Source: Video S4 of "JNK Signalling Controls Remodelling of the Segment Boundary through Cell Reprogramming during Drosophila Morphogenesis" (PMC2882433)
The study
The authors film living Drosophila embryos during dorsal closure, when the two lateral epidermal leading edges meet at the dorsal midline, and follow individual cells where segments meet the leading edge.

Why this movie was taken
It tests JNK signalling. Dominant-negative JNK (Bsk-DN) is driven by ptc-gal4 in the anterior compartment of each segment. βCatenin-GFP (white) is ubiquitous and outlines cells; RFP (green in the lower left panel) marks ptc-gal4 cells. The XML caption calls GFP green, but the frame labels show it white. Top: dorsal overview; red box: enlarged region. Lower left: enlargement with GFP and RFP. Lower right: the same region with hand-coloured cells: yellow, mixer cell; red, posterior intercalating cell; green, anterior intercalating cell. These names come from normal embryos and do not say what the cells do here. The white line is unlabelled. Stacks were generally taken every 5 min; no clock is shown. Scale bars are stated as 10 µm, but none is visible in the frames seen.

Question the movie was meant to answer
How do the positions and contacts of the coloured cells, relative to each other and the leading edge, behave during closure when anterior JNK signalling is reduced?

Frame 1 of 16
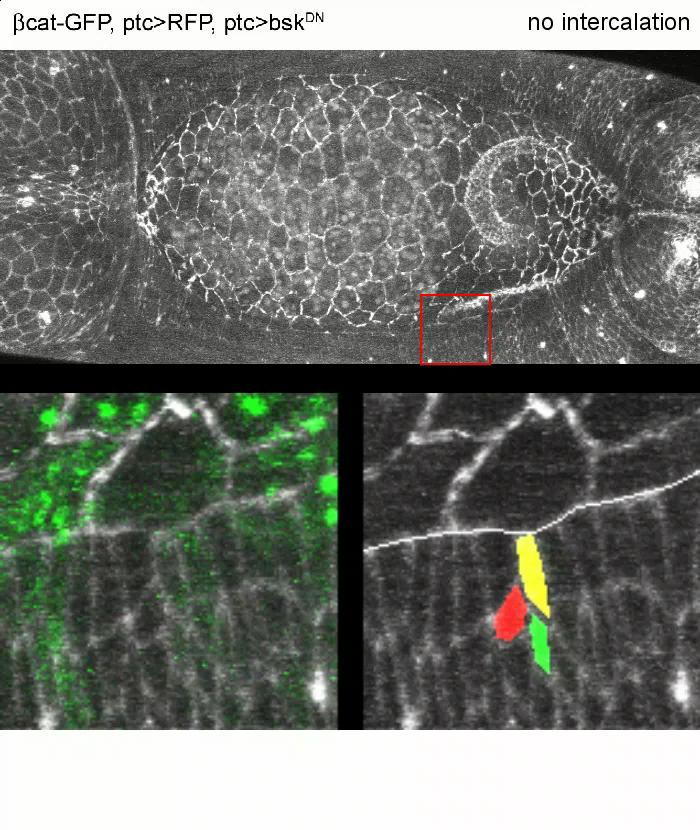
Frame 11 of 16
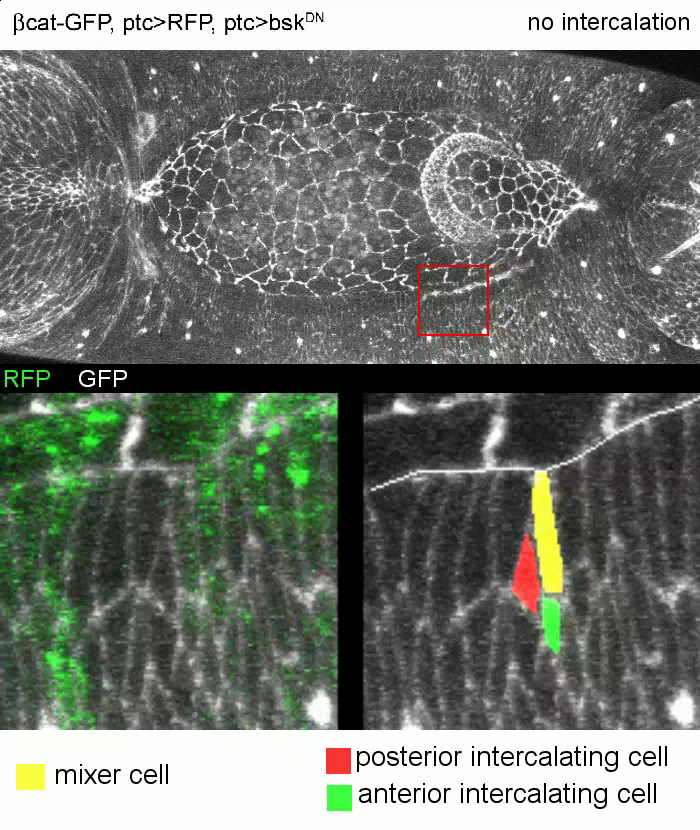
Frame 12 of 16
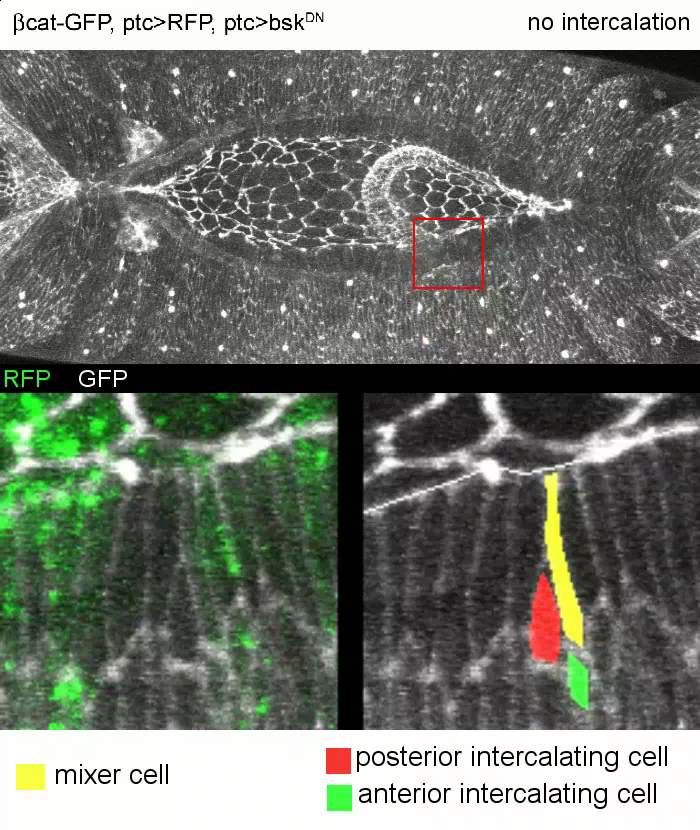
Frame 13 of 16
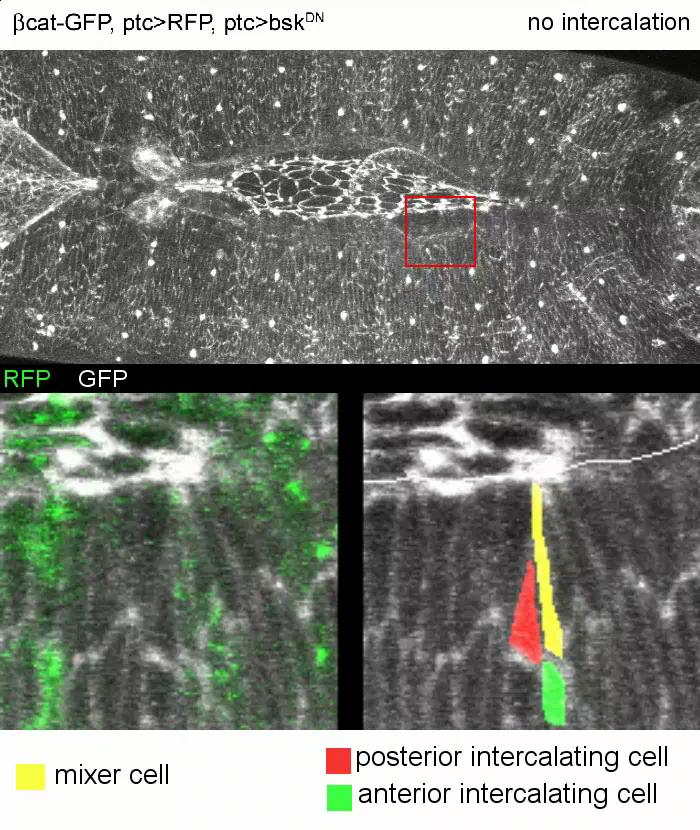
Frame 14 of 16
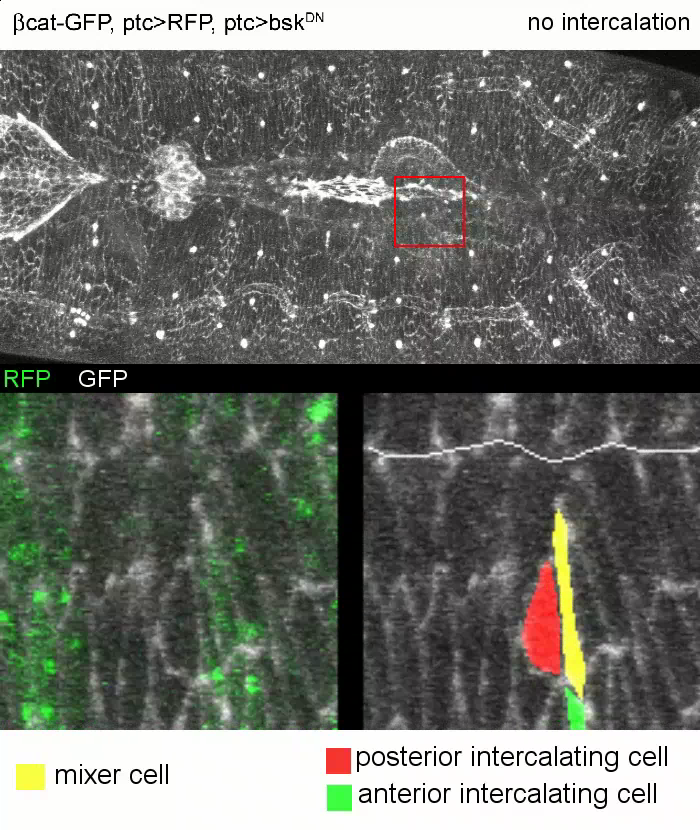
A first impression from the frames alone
A cell with little detectable driver activity fails to insert, suggesting a non-autonomous need for JNK. The posterior intercalating-position cell shows little RFP in any frame, as expected for a ptc-negative posterior-compartment cell, yet it never gains the edge. Inference: its insertion may require the mixer or other anterior cells to release or remodel junctions, or to send a JNK-dependent signal. RFP is patchy and does not measure JNK activity.

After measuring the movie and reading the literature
Untouched cell stays out when neighbours lose JNK
In one fly embryo with JNK signalling blocked in the front half of each segment, one back-half cell that shows little sign of the blocking driver still fails to join the closing edge; the authors had already reported, from the reverse experiment, that such cells depend on JNK in their neighbours.

What could not be tested comes first. Neither the movie nor the paper inhibits JNK in the mixer alone, and no JNK reporter is identified in the posterior intercalating cell itself. The movie is one segment in one embryo.

During normal dorsal closure an anterior 'mixer' cell at each segment boundary gains Engrailed and slips into the posterior compartment; one anterior and one posterior second-row cell can then enter the edge behind it. Video S4 blocks JNK in ptc-driven anterior cells.

The observation holds. The file contains seven time points, since frames 1-10 are one still; Figure S4 spaces them over 213 minutes. With the authors' outlines laid on the RFP panel, the one posterior cell has the lowest driver signal of the three cells at 7 of 7 times: median 2.8, against 15.9 in the mixer and 17.2 in the anterior cell. It is no darker than the rest of its stripe, as expected of a posterior cell. It touches the edge at 0 of 7 times, staying 48-109 pixels away, while the same kind of tip measure detects insertion in wild-type Video S2. It does move closer at the end, the mixer's outline leaves the edge at frame 14, and 36-minute steps could miss a brief contact. The driver-positive anterior cell fails too.

That the posterior cell depends on JNK elsewhere is well supported, but by the paper, not by this movie. Anterior inhibition brings intercalation to near zero in six embryos. Posterior inhibition is reported to have no phenotype, and the still shows the posterior cell at the edge; this is one image, without a bar in the count plot. The reporter puc-lacZ is lost in the mixer and kept in a posterior cell beside it, in one example. Puckered overexpression agrees. The authors conclude that JNK is needed 'in the anterior compartment, most likely in the MCs', and that mixer formation precedes insertion.

Mechanism is untested. Reduced tension could contribute: cable ablation slows insertion, zipper mutants intercalate slightly less, and the green channel is bright over the amnioserosa, though yolk could explain that. Most ptc>bskDN embryos still close. Natural variation could explain this single cell, not the six-embryo count.

I put 85% on a requirement outside the posterior cell and 65% on the mixer. The nearest paper is the source itself; what remains new is a per-cell measurement. Six searches found no other such test. Real, correctly read, already published.

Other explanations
1. Undetected Bsk-DN in the posterior cell. For: RFP is dim and punctate; early or weak expression could be missed. Against: RFP 3.7-11 times lower than the mixer; direct posterior Bsk-DN reported normal. About 6%.
2. General loss of edge or amnioserosa tension (still non-autonomous). For: cable ablation slows insertion, n = 2; zipper mutants have somewhat fewer intercalations, p = 0.06, n = 5; the green channel over the amnioserosa is 3-4 times brighter than over epidermis, so driver activity there is possible, though yolk or autofluorescence would look alike. Against: slowing is not abolition; 87% of ptc>bskDN embryos close. About 12% as main cause.
3. Normal variation. For: number per boundary ranges 0-3 and is low at A6-7; the boxed segment is unlabelled and toward the rear. This cannot be excluded for this 1 cell. Against as a general account: near-zero counts across 6 embryos.
4. Hand-colouring error or lost track over 36-min steps. Against: outlines match RFP stripes. Under 10%.
5. The driver-positive anterior cell, not the mixer, is needed. Against: wild-type boundaries average more posterior than anterior insertions, which is indirect. Unlikely.

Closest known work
Nearest: PMC2882433 (opened; source). Same genotype, same failure, same conclusion, plus the reciprocal posterior experiment. Left as new: only the per-cell RFP and distance measurements and the word non-autonomous.
PMC6469929 (opened at search hits): mixer and posterior intercalating cells as two sources of added edge cells, citing the source; no compartment-specific JNK test in the passages read.
PMC5495517 (opened at search hits): Egfr in lateral epidermis acts non-autonomously on JNK in edge cells through Scarface; other direction, no intercalation.
PMC5344535 (opened at search hits): JNK and segment-polarity crosstalk at the edge; no posterior-cell insertion test in the passages read.
Roumengous et al. 2017, known only as a citation; not opened.

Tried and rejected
Treating 16 frames as 16 time points (10 are one still). Red cell as uniquely RFP-poor (its whole stripe is). Amnioserosa driver activity, weighed through channel brightness, cannot be separated from yolk signal. Segment identity could not be fixed from the overview. The simple tip-column distance of a check missed the line at frame 15, so the line was traced. Six searches returned no other paper making this test.

